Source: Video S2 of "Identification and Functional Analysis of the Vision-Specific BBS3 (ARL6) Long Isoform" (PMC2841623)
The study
BBS3 is a gene of Bardet-Biedl syndrome, a disorder that includes retinal degeneration. It makes two transcripts, bbs3 and a longer splice form, bbs3L. The authors use antisense morpholinos in zebrafish to block both transcripts or only the long one, and also make a mouse lacking the long form, to test what each form does.

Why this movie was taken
It is an example of the vision startle assay on one 5-day-old zebrafish injected with the bbs3 long morpholino, which targets only the long transcript. The fish is light-adapted for 1 h, then the white light is blocked by a shutter for about 1 s; the assay uses five trials 30 s apart. An abrupt movement within 1 s of the stimulus is scored as a response. Afterwards the fish is probed with the tip of a blunt needle. Single transmitted-light view, no fluorescent marker; dark frames are the light being off. Described as real-time; frame interval and scale are not given.

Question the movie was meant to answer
What does the fish do, if anything, when the light changes and when it is probed with the needle?

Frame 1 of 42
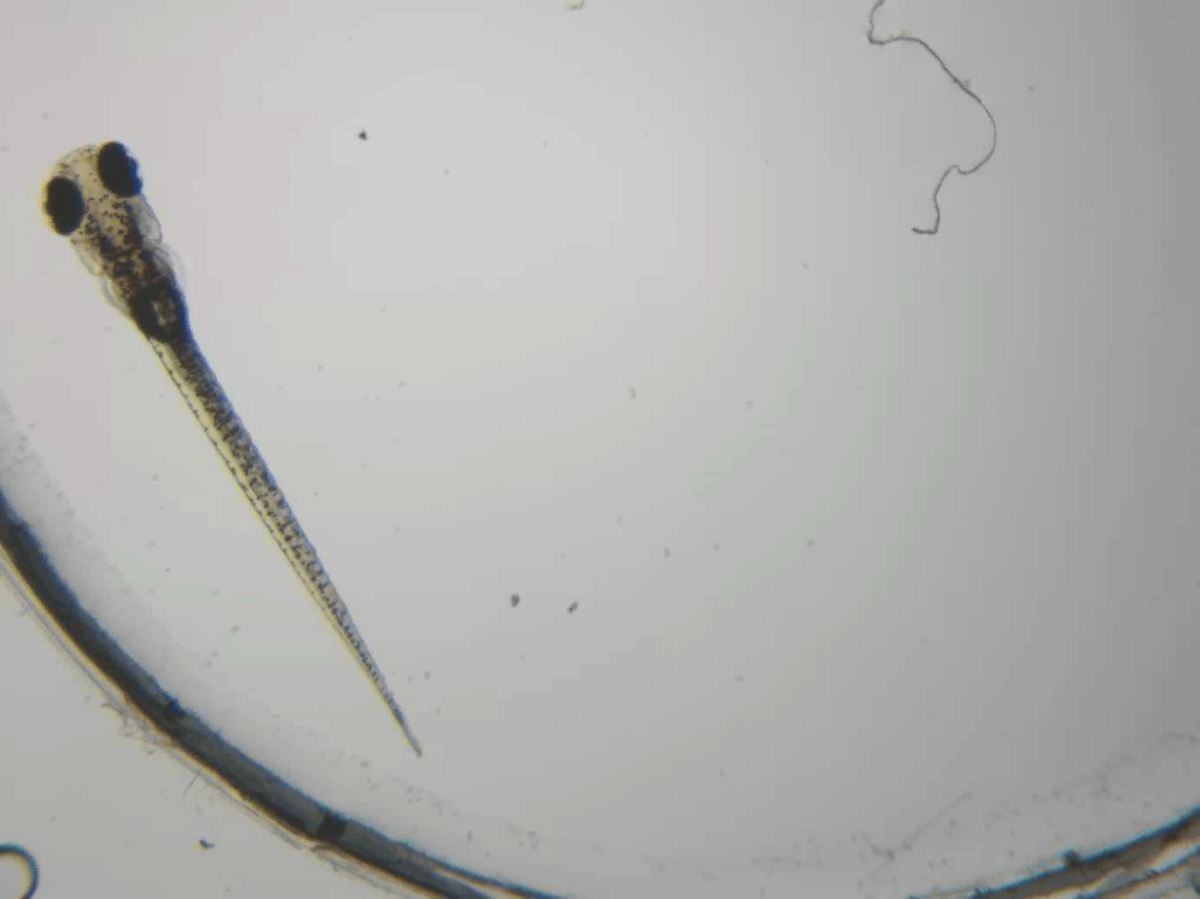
The system is the escape circuit of a 5-day-old zebrafish larva, which can be driven by sight or by touch. Normally, when light drops, photoreceptors depolarise and release more glutamate, OFF bipolar cells pass the signal to ganglion cells, and the brain recruits hindbrain reticulospinal neurons, whose spinal targets contract trunk muscle in an abrupt bend or swim. A needle instead excites trigeminal or spinal touch neurons, which reach much of the same motor machinery without the retina. The two stimuli together can therefore separate a visual deficit from a general inability to move.

The morpholino targets only bbs3L. BBS3/ARL6 is a small GTPase that, in other work, recruits the BBSome for ciliary trafficking; the photoreceptor outer segment is a modified cilium, so vision is a plausible weak point.

At present the light is on and the larva rests with its trunk straight and no tail bend. It is seen from above with both eyes visible, so its posture is roughly upright. The eyes are large and densely pigmented, the pectoral fins are present and melanophores line the trunk, so gross development looks good. Pigmented eyes do not show that the photoreceptors work, and stillness in one frame says nothing yet about responsiveness.

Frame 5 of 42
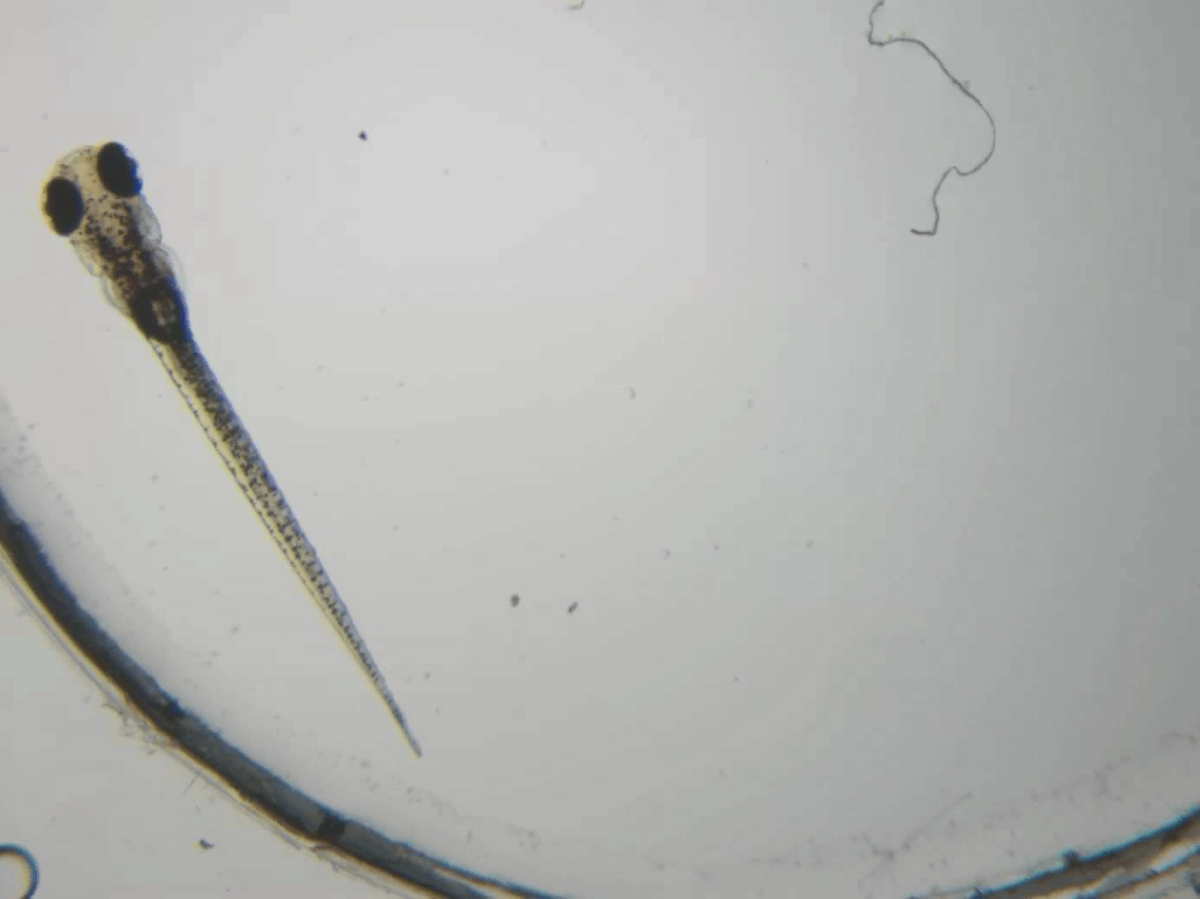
The larva stays at rest in steady light: its trunk remains straight, its tail does not bend, and its head and pectoral fins hold the same position throughout. None of these frames is dark, so the visual pathway has not visibly been challenged, and this stillness is a baseline rather than a failed response.

Quiet periods are expected, since in other work larvae of this age swim in short bouts separated by rests, when the spinal swimming circuits are not driving rhythmic contraction of the trunk muscle. The pause alone cannot tell a healthy resting fish from one with a visual or motor defect. It does help the test, because against this quiet background an abrupt bend at light-off would be easy to attribute to the stimulus rather than to spontaneous swimming.

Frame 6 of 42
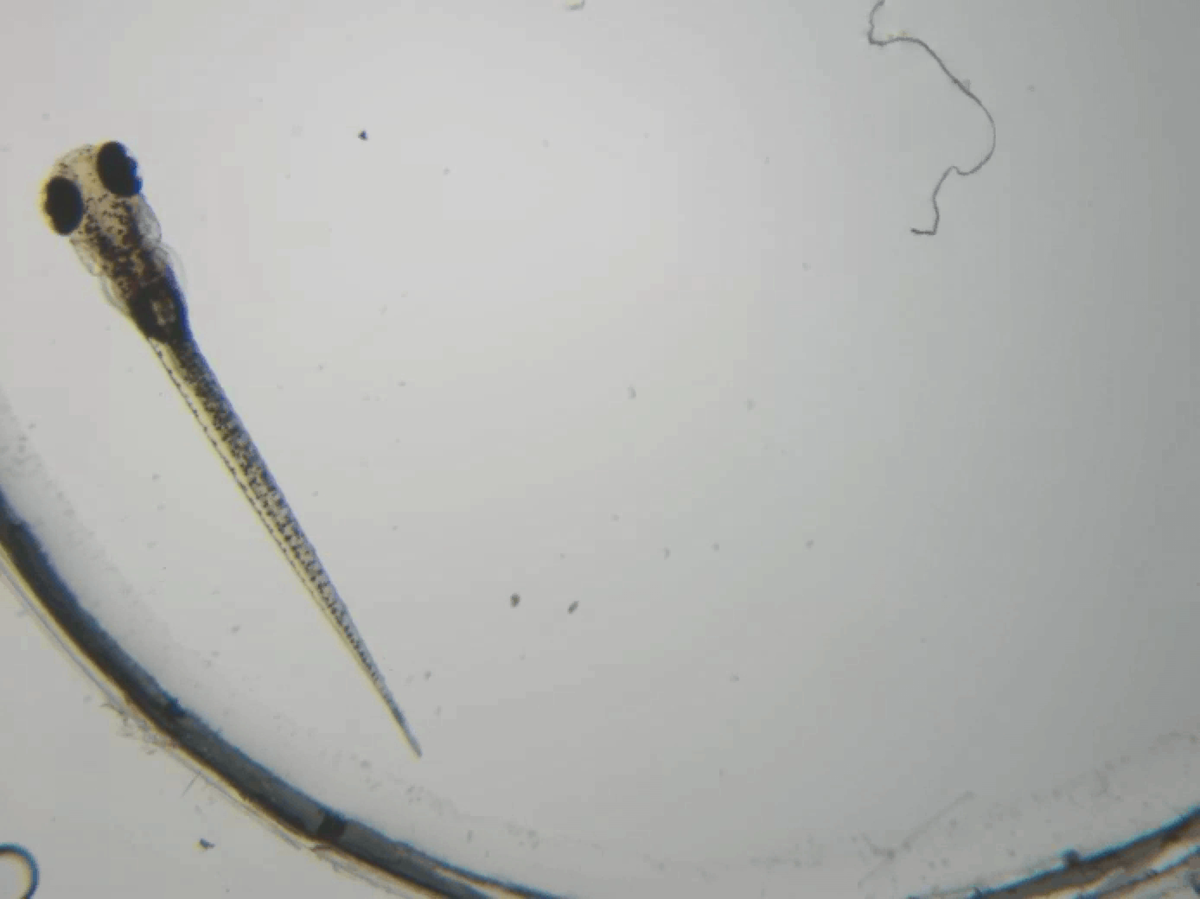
The larva is still at rest in the light, with its trunk straight, its tail tip in the same place and its eyes and pectoral fins unmoved. An escape or swim bout usually leaves a larva displaced or turned, so the unchanged position and heading make it unlikely that one occurred between these two frames. The spinal swimming circuits are probably still quiet.

No dark period is visible here, so this adds to the baseline and says nothing yet about whether loss of bbs3L impairs the response to light-off.

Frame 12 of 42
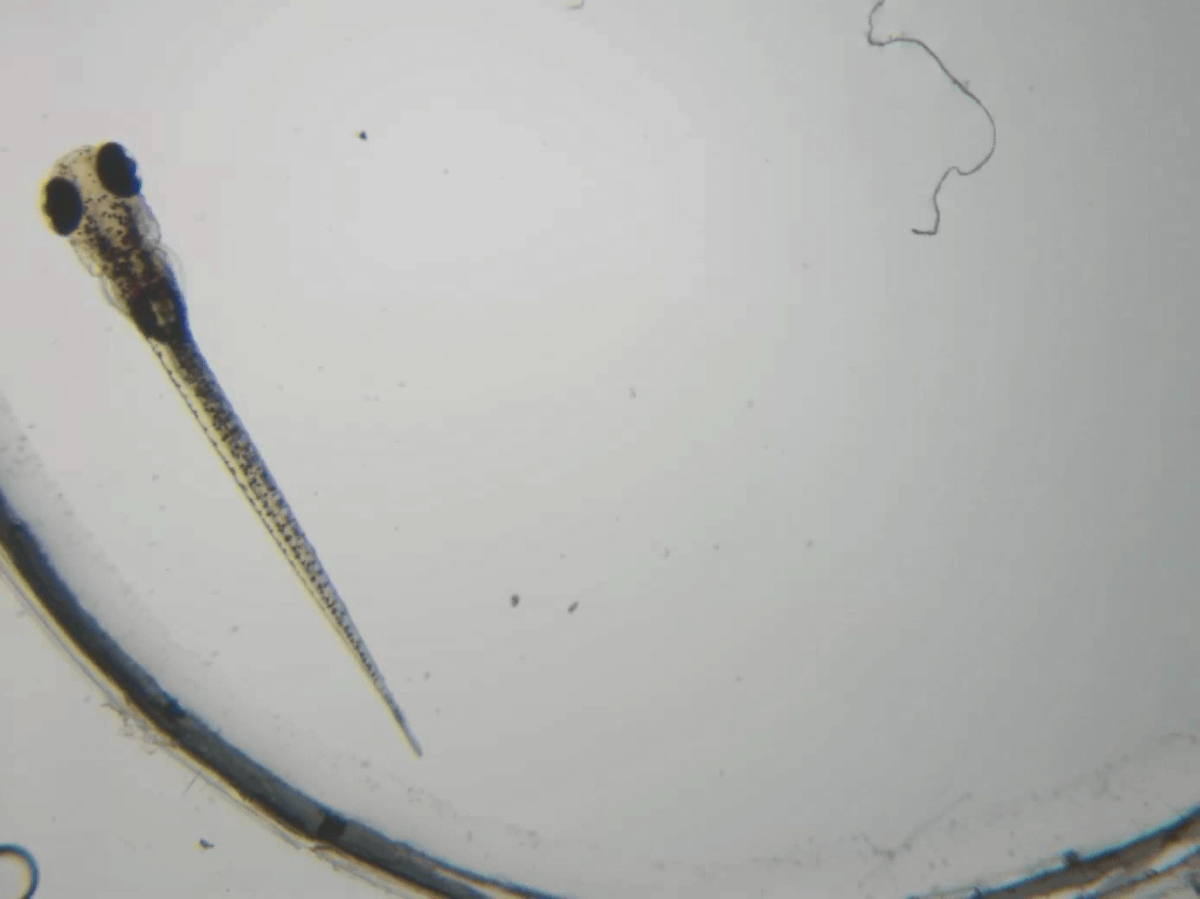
The larva did not visibly change: in every frame of this interval its trunk stays straight, its tail tip stays put, and its eyes and pectoral fins hold their angles. The trunk motor circuits therefore show no sign of a bout, and the fish neither drifts nor rolls, so it is probably resting on or near the dish floor.

The light stays on throughout, so no light-off stimulus has been missed here. In a working retina, cones held in steady light for an hour would be adapted, releasing glutamate at a reduced rate and ready to raise it sharply when light falls. Whether that holds in this bbs3L-depleted fish cannot be judged from its stillness; only a dark period, and then the needle, can separate a quiet fish from one that does not see or cannot move.

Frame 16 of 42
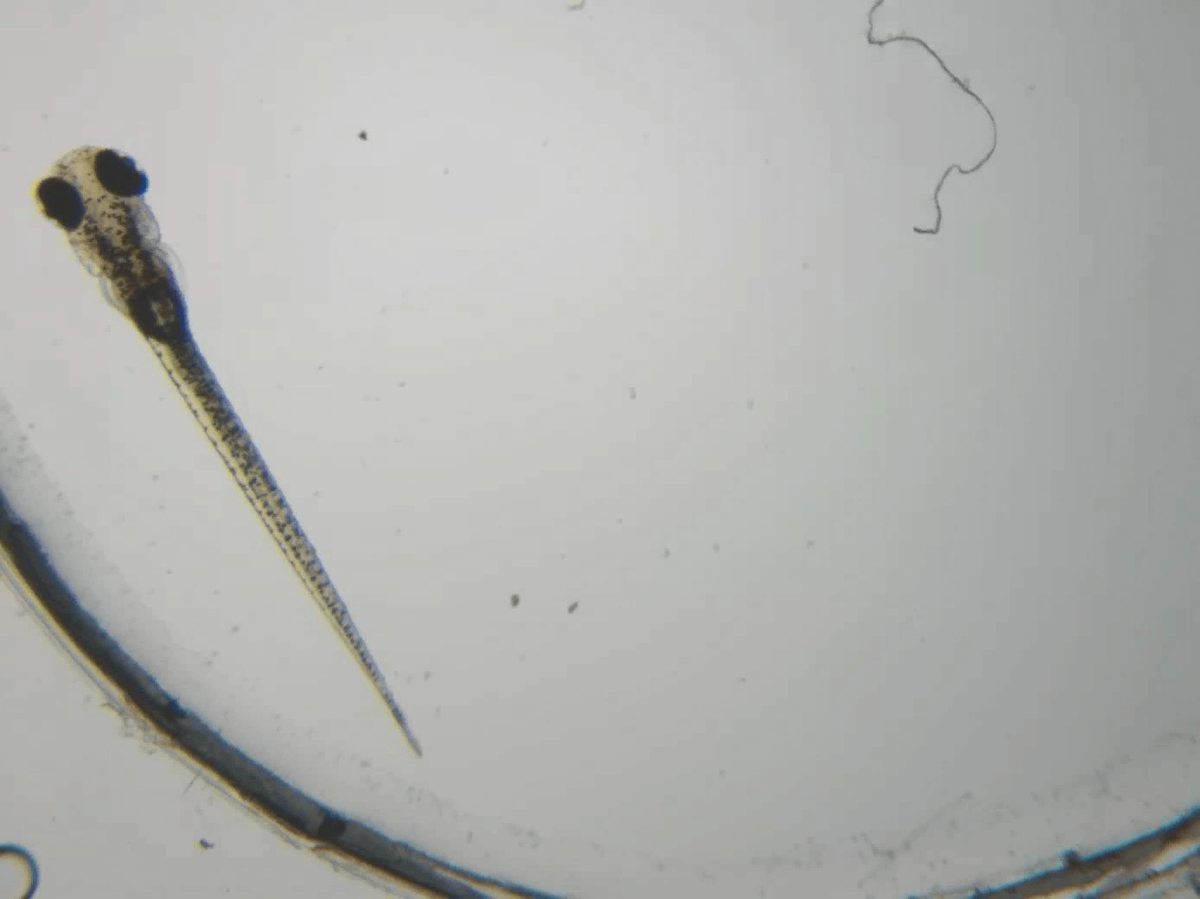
The larva makes an eye movement while its trunk stays at rest. Its eyes hold one angle through frame 14, then by frame 15 both have turned the same way by about 20 to 25 degrees, toward the fish's left in this dorsal view, and they keep the new angle in frame 16. The trunk and tail do not bend, so this is no startle or swim bout.

The abrupt, conjugate turn followed by a hold fits a spontaneous saccade. Probably hindbrain burst neurons drove the left lateral rectus through abducens neurons and the right medial rectus through oculomotor neurons, and integrator neurons now hold the position. The fish therefore has working oculomotor circuits and eye muscles, but in other work larvae also make such saccades in darkness (PMC5050213), so this does not show that the retina works without bbs3L.

The light stays on throughout, so a change of illumination did not trigger the turn.

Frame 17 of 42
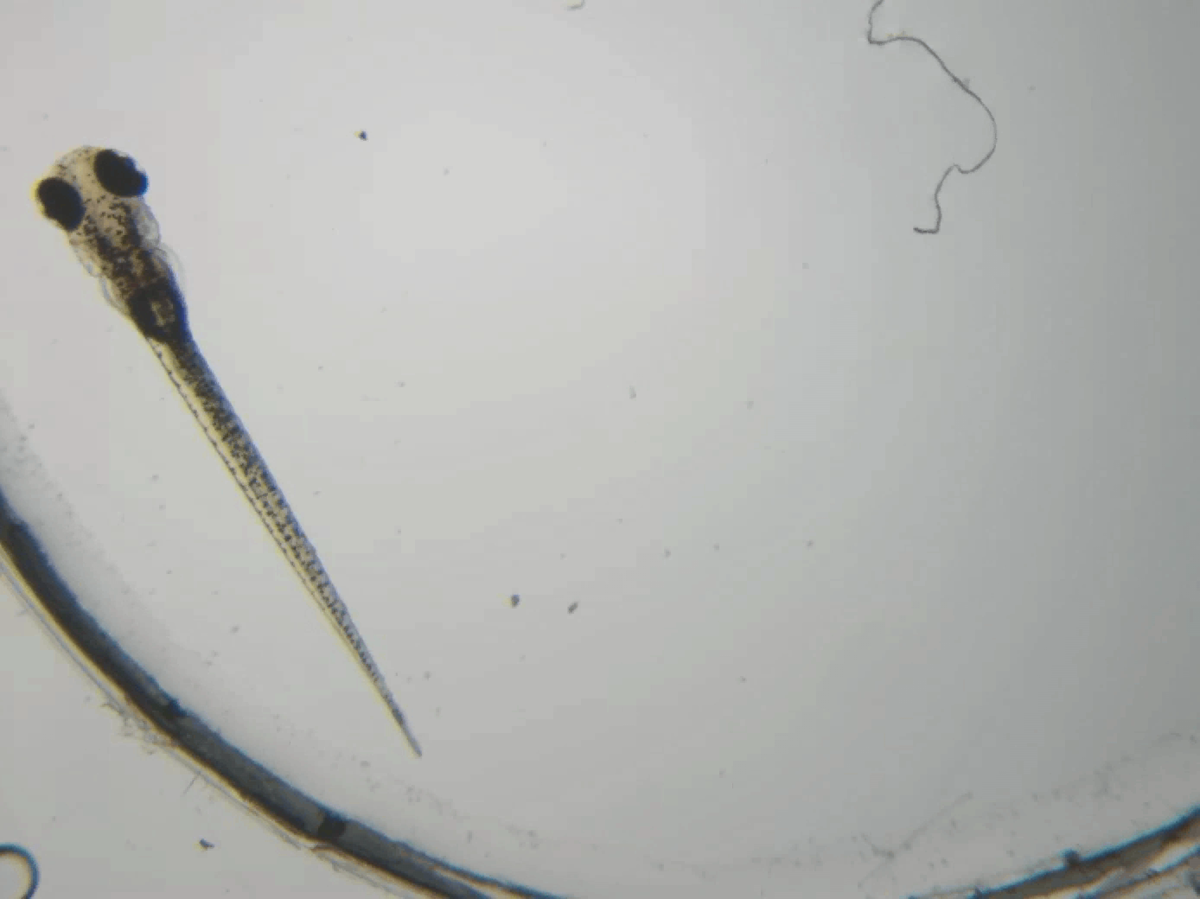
The larva did not visibly change: its trunk and tail stay straight, its pectoral fins keep their angle, and both eyes remain turned toward the fish's left. The held gaze adds a little support to the earlier reading of a saccade followed by fixation. In other work, persistent firing of hindbrain integrator neurons keeps the eye muscles at a steady tension between saccades, and that is probably happening here. With no drift back toward centre over this interval, the hold looks reasonably stable, though the unknown frame spacing prevents any estimate of its duration.

The light is on in both frames, so neither shows a challenge to the retina. The fish's unchanged position and heading make a startle or swim bout between them unlikely, but its rest still says nothing about whether loss of bbs3L impairs vision.

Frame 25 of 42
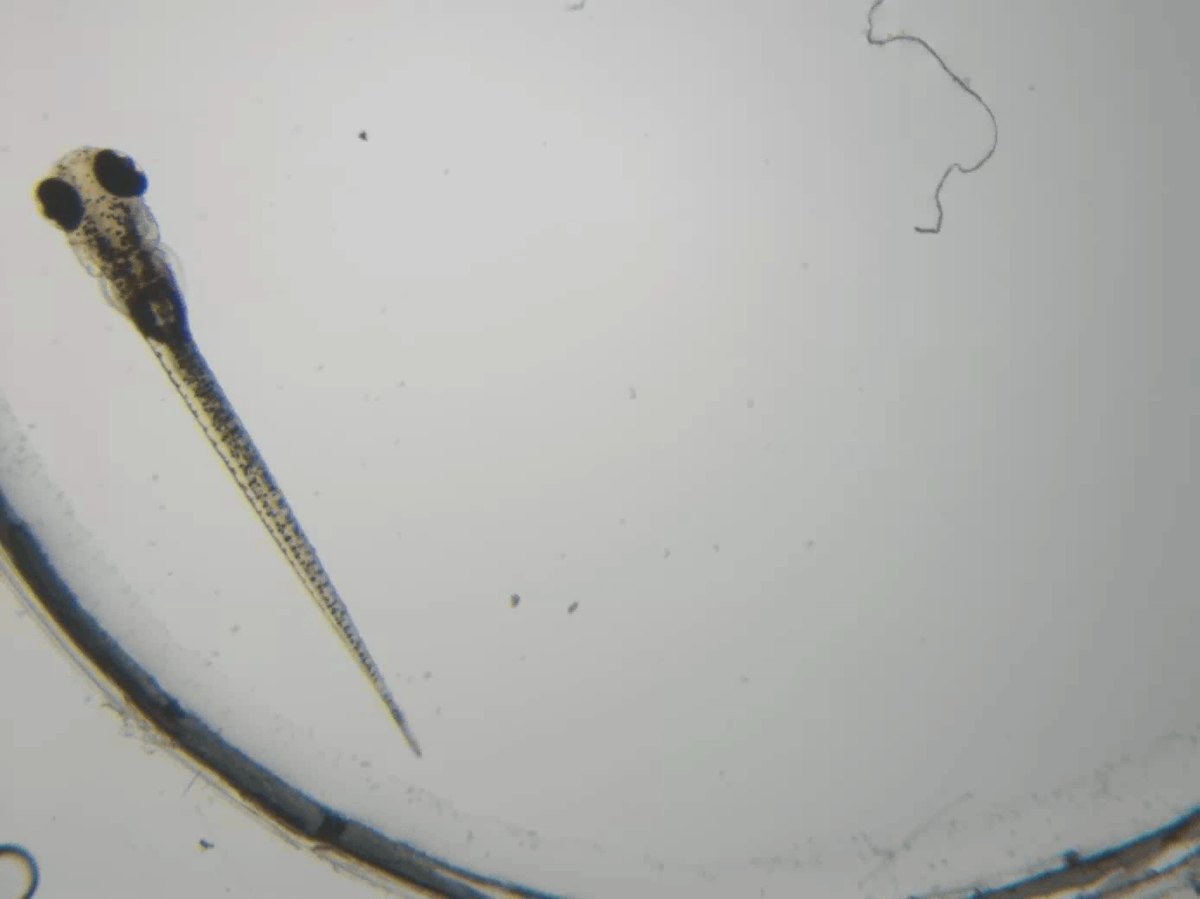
The larva has now had its light-off stimulus and shows no startle by the time the light returns. It rests in the light through frame 20, the light is off in frames 21 to 24, and in frame 25 the fish is back in view in the same place, with its trunk straight, tail tip and heading unchanged, pectoral fins folded and eyes still turned to its left. If the dark pulse lasted the stated second or so, each frame is roughly a quarter of a second.

The drop in light should have made photoreceptors release more glutamate and driven OFF bipolar cells, yet the reticulospinal neurons evidently did not recruit the trunk strongly enough to displace the fish. The darkness hides it, so a small twitch that returned to the same pose could be missed. In the wild-type example from the same study, the fish was also still in place when the light came back, but its pectoral fins were already beating and its body was bent double one frame later. The folded fins here already differ from that, though the moments after the light's return still matter.

A missing response would fit weak photoreceptor signalling after bbs3L loss, but also failure further along the visual pathway, a motor defect or one missed trial. Touch has not yet been tested, so the motor explanation remains open. The gaze kept through the dark suggests that the oculomotor integrator went on holding the eyes.

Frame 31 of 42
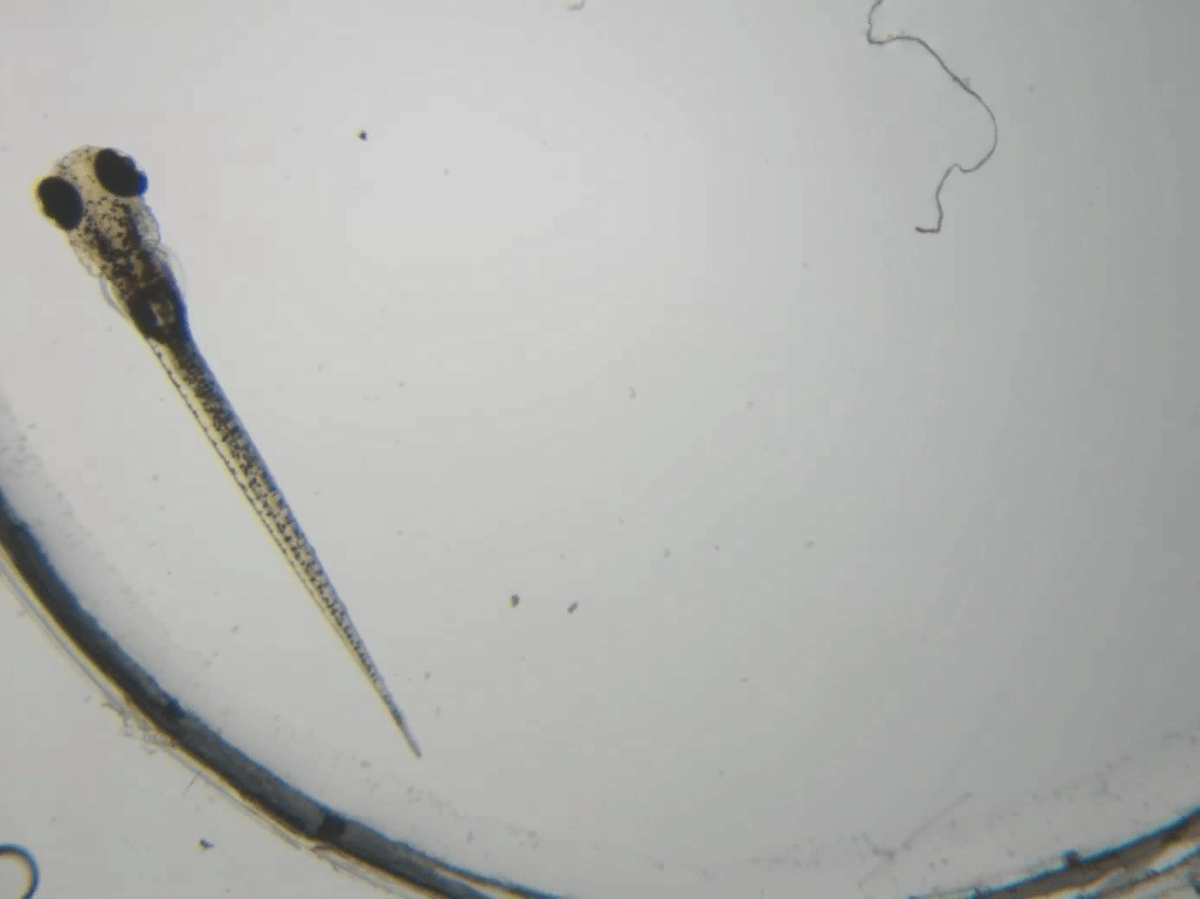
The larva gives no startle after the light returns, so this light-off and light-on trial has passed without an escape. Through frames 26 to 29 its trunk, tail, fins and eyes stay still. In the wild-type example the whole body was bent one frame after the light's return and the fish had turned well away by the next, so the retina of a sighted larva can drive the trunk muscle within this time. In this fish neither the light decrement nor the light's return evidently reached the reticulospinal neurons strongly enough to do so.

In frame 30 the front half of the fish makes a very small movement: its head and front trunk shift and tilt by about half a percent of body length, the base of the right pectoral fin changes its fold, and by frame 31 the body is almost back. The tail tip and the suspended thread do not move, so this is probably the fish's own muscle, perhaps a fin adjustment, rather than water flow. The eyes keep their leftward gaze.

If the dark pulse lasted about a second, this twitch came a little over a second after the light returned and more than two seconds after it went off. It is too late and too weak to look like a startle, though a feeble delayed response cannot be excluded. It does show that the fish is alive to move. One missed trial fits poor vision after bbs3L loss, but only touch can show that the escape circuit still works.

